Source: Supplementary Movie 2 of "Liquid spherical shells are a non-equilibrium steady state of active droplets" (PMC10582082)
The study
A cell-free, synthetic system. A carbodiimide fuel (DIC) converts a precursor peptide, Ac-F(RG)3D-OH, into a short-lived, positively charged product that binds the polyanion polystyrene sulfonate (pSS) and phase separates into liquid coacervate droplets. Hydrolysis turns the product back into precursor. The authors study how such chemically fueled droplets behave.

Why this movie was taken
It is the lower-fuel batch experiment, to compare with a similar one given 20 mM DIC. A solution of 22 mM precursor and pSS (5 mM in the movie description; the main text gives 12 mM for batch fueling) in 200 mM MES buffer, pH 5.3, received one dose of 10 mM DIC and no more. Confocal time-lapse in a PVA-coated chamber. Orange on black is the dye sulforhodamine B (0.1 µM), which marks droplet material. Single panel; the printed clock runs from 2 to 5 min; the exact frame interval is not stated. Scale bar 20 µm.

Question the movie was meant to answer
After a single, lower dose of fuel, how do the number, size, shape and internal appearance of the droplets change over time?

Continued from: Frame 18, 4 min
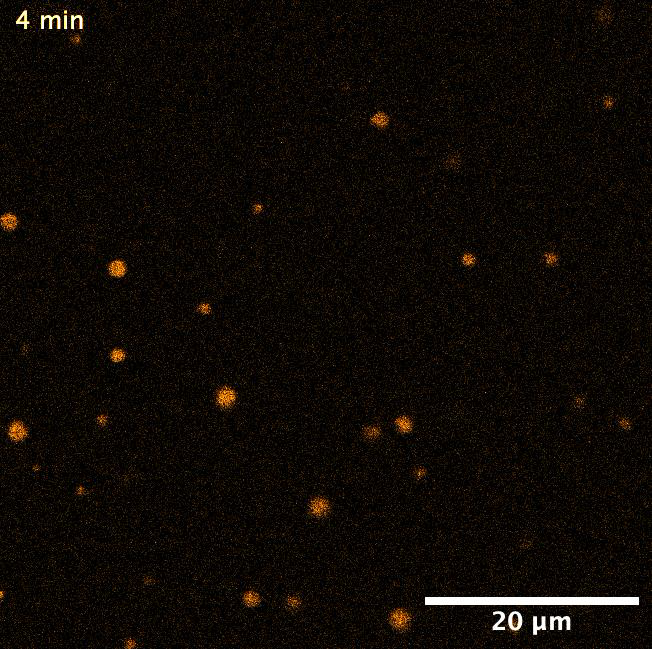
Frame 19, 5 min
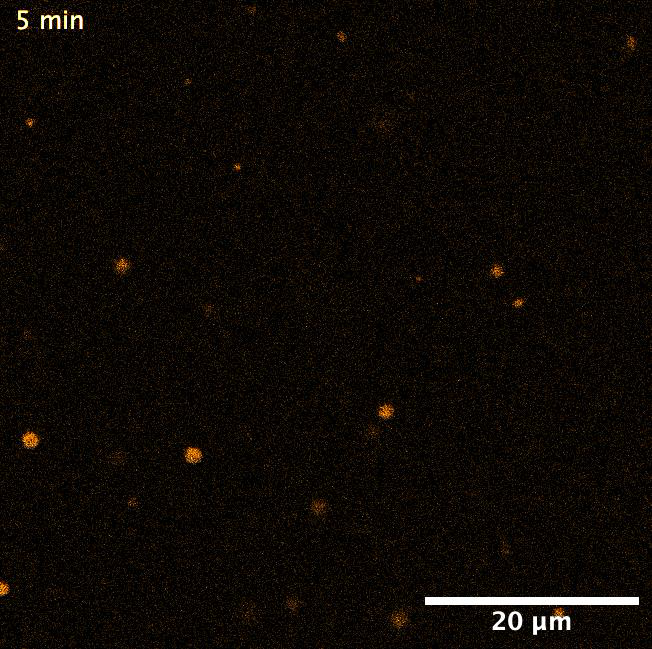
The coacervate is close to disappearing, probably because too little product survives hydrolysis to bind pSS. The most confidently matched sharp droplet, at the left edge, narrows from about 1.9 to 1.6 µm, losing roughly 40% of its estimated volume, and no sharp survivor much exceeds 1.6 µm. Fewer compact droplets remain in the plane. Several others near the lower edge and centre keep almost the same position but fade to faint smudges, as expected if they are dissolving, though sinking or rising out of focus could look the same.

The two brightest survivors still concentrate sulforhodamine B about as strongly as before. That weakens the earlier idea that all remaining droplets release dye as they weaken: small size and focus probably explain much of the dimming, and the material left seems to remain a dense, dye-rich phase while it shrinks. No new fusion is evident, as expected for few, widely spaced droplets. No vacuoles are visible, although interiors this small are barely resolved.

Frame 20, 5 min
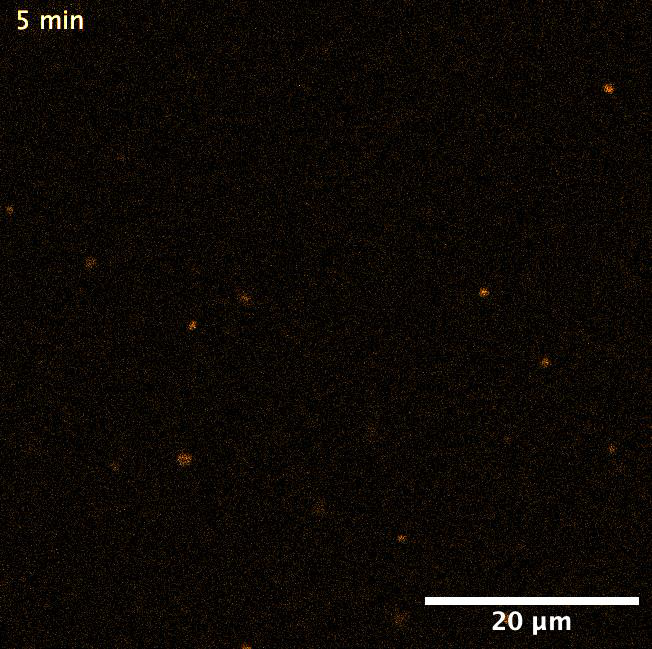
The condensed phase is almost gone, probably because hydrolysis has left too little product to hold pSS together. One of the two brightest survivors, at the lower left, has probably moved only slightly while narrowing from about 1.6 to 1.3 µm and dimming markedly. The other, at the left edge, has no clear counterpart, so it has dissolved or left the plane. The remaining droplets are mostly about 1 µm or less, and two that keep nearly the same place near the lower edge have faded further.

Even the best survivor is now dim, so the earlier sign of undiminished dye enrichment no longer holds. Its coacervate may be releasing sulforhodamine B, but a droplet this small also fills less of the optical section, and defocus could contribute. The surrounding solution no longer brightens, although its dye signal had roughly doubled by the start of 4 min, so most dye was probably released earlier and too little dense phase remains to add to it.

No fusion is evident. No vacuoles or shells appeared in the sampled frames while interiors were resolvable, so this lower dose favoured coalescence, then gradual shrinkage as continuous liquid.

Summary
DIC activates the precursor peptide into a product that binds pSS and condenses with it, while hydrolysis keeps destroying that product, so droplets last only while fuel sustains it. The clock advances one minute per six frames, about 10 s each. At clock 2 min, many round droplets, about 1.5 to 5 µm across, already concentrate sulforhodamine B. During that minute they coalesce widely: joined pairs become single round droplets of roughly conserved volume, reaching about 5.3 µm, while most sharp, solitary droplets change little. Surface tension therefore reshapes a fluid coacervate. Through 3 min fusion continues, but matched solitary droplets narrow in interval after interval, probably because hydrolysis has overtaken activation as DIC runs out. During 4 min dissolution dominates and accelerates, with the largest droplets falling from about 3.9 to 1.7 µm and many disappearing from the plane, although a few probable fusions persist. At 5 min only sparse, dim droplets of about 1 µm remain, and by 6 min hardly any are detectable. Product and fuel were not measured, so the chemical cause is inferred from the timing and known reaction scheme.

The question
After one 10 mM dose, the number of droplets in the plane stays near 80 to 90 through 2 min, because droplets drifting or settling into view replace those that merge. It falls to about 65 by the end of 3 min, about 20 by the end of 4 min and essentially none by the end of 5 min. Droplets enlarge by coalescence during 2 min and shrink from about 3 min. Shapes stay round, apart from oval, peanut or lobed forms that relax after fusion. Interiors remain evenly filled with dye, without vacuoles or shells, down to roughly 2 µm. Number is answered only partly, because this is a single focal plane, and formation before 2 min is not shown. In the paper's 20 mM movie, droplets reach about 11 µm; vacuoles first appear at 3 min in the largest droplet, then mostly in others above about 6.5 µm, and become shells by 5 to 6 min. The 10 mM droplets never reach the sizes that first open, which fits a size threshold, although fuel dose and composition also differ.

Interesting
First, how loss scales with droplet size. Simple diffusion-limited loss, which should narrow small droplets faster, fits poorly in most intervals. Equal loss of diameter and loss in proportion to size fit almost equally at 3 min, and late in 4 min larger droplets tend to lose more width, closer to proportional. With EDC, droplets of the same peptide and pSS lose volume at the hydrolysis rate whatever their size (PMC9400878). Here the fractional diameter loss also accelerates, from about 5% to 18% per 10 s, so one constant rate does not describe it. Confidence is moderate, given edge blur. Tracking volumes in fast z-stacks, with product measured in parallel, would test it.

Second, some touching pairs separate intact while others fuse. Residual surface charge or slow film drainage could delay merging, but depth overlap explains some cases. Confidence is low to moderate. Z-stacks, zeta potential and varied salt would help.

Third, the dye signal of the surrounding solution roughly doubles between 2 min and the start of 4 min, then levels off, while droplets of the same size dim only gradually until the end. Shrinking droplets probably return dye to the dilute phase, and enrichment probably weakens too, but the rise begins before shrinkage is clear. Late dimming also includes partial filling of the optical section. Confidence is moderate for the rise and low for its cause, since brightness is displayed nonlinearly and the dye reports neither component directly. Labelled pSS and peptide, imaged with calibrated standards, would separate these.

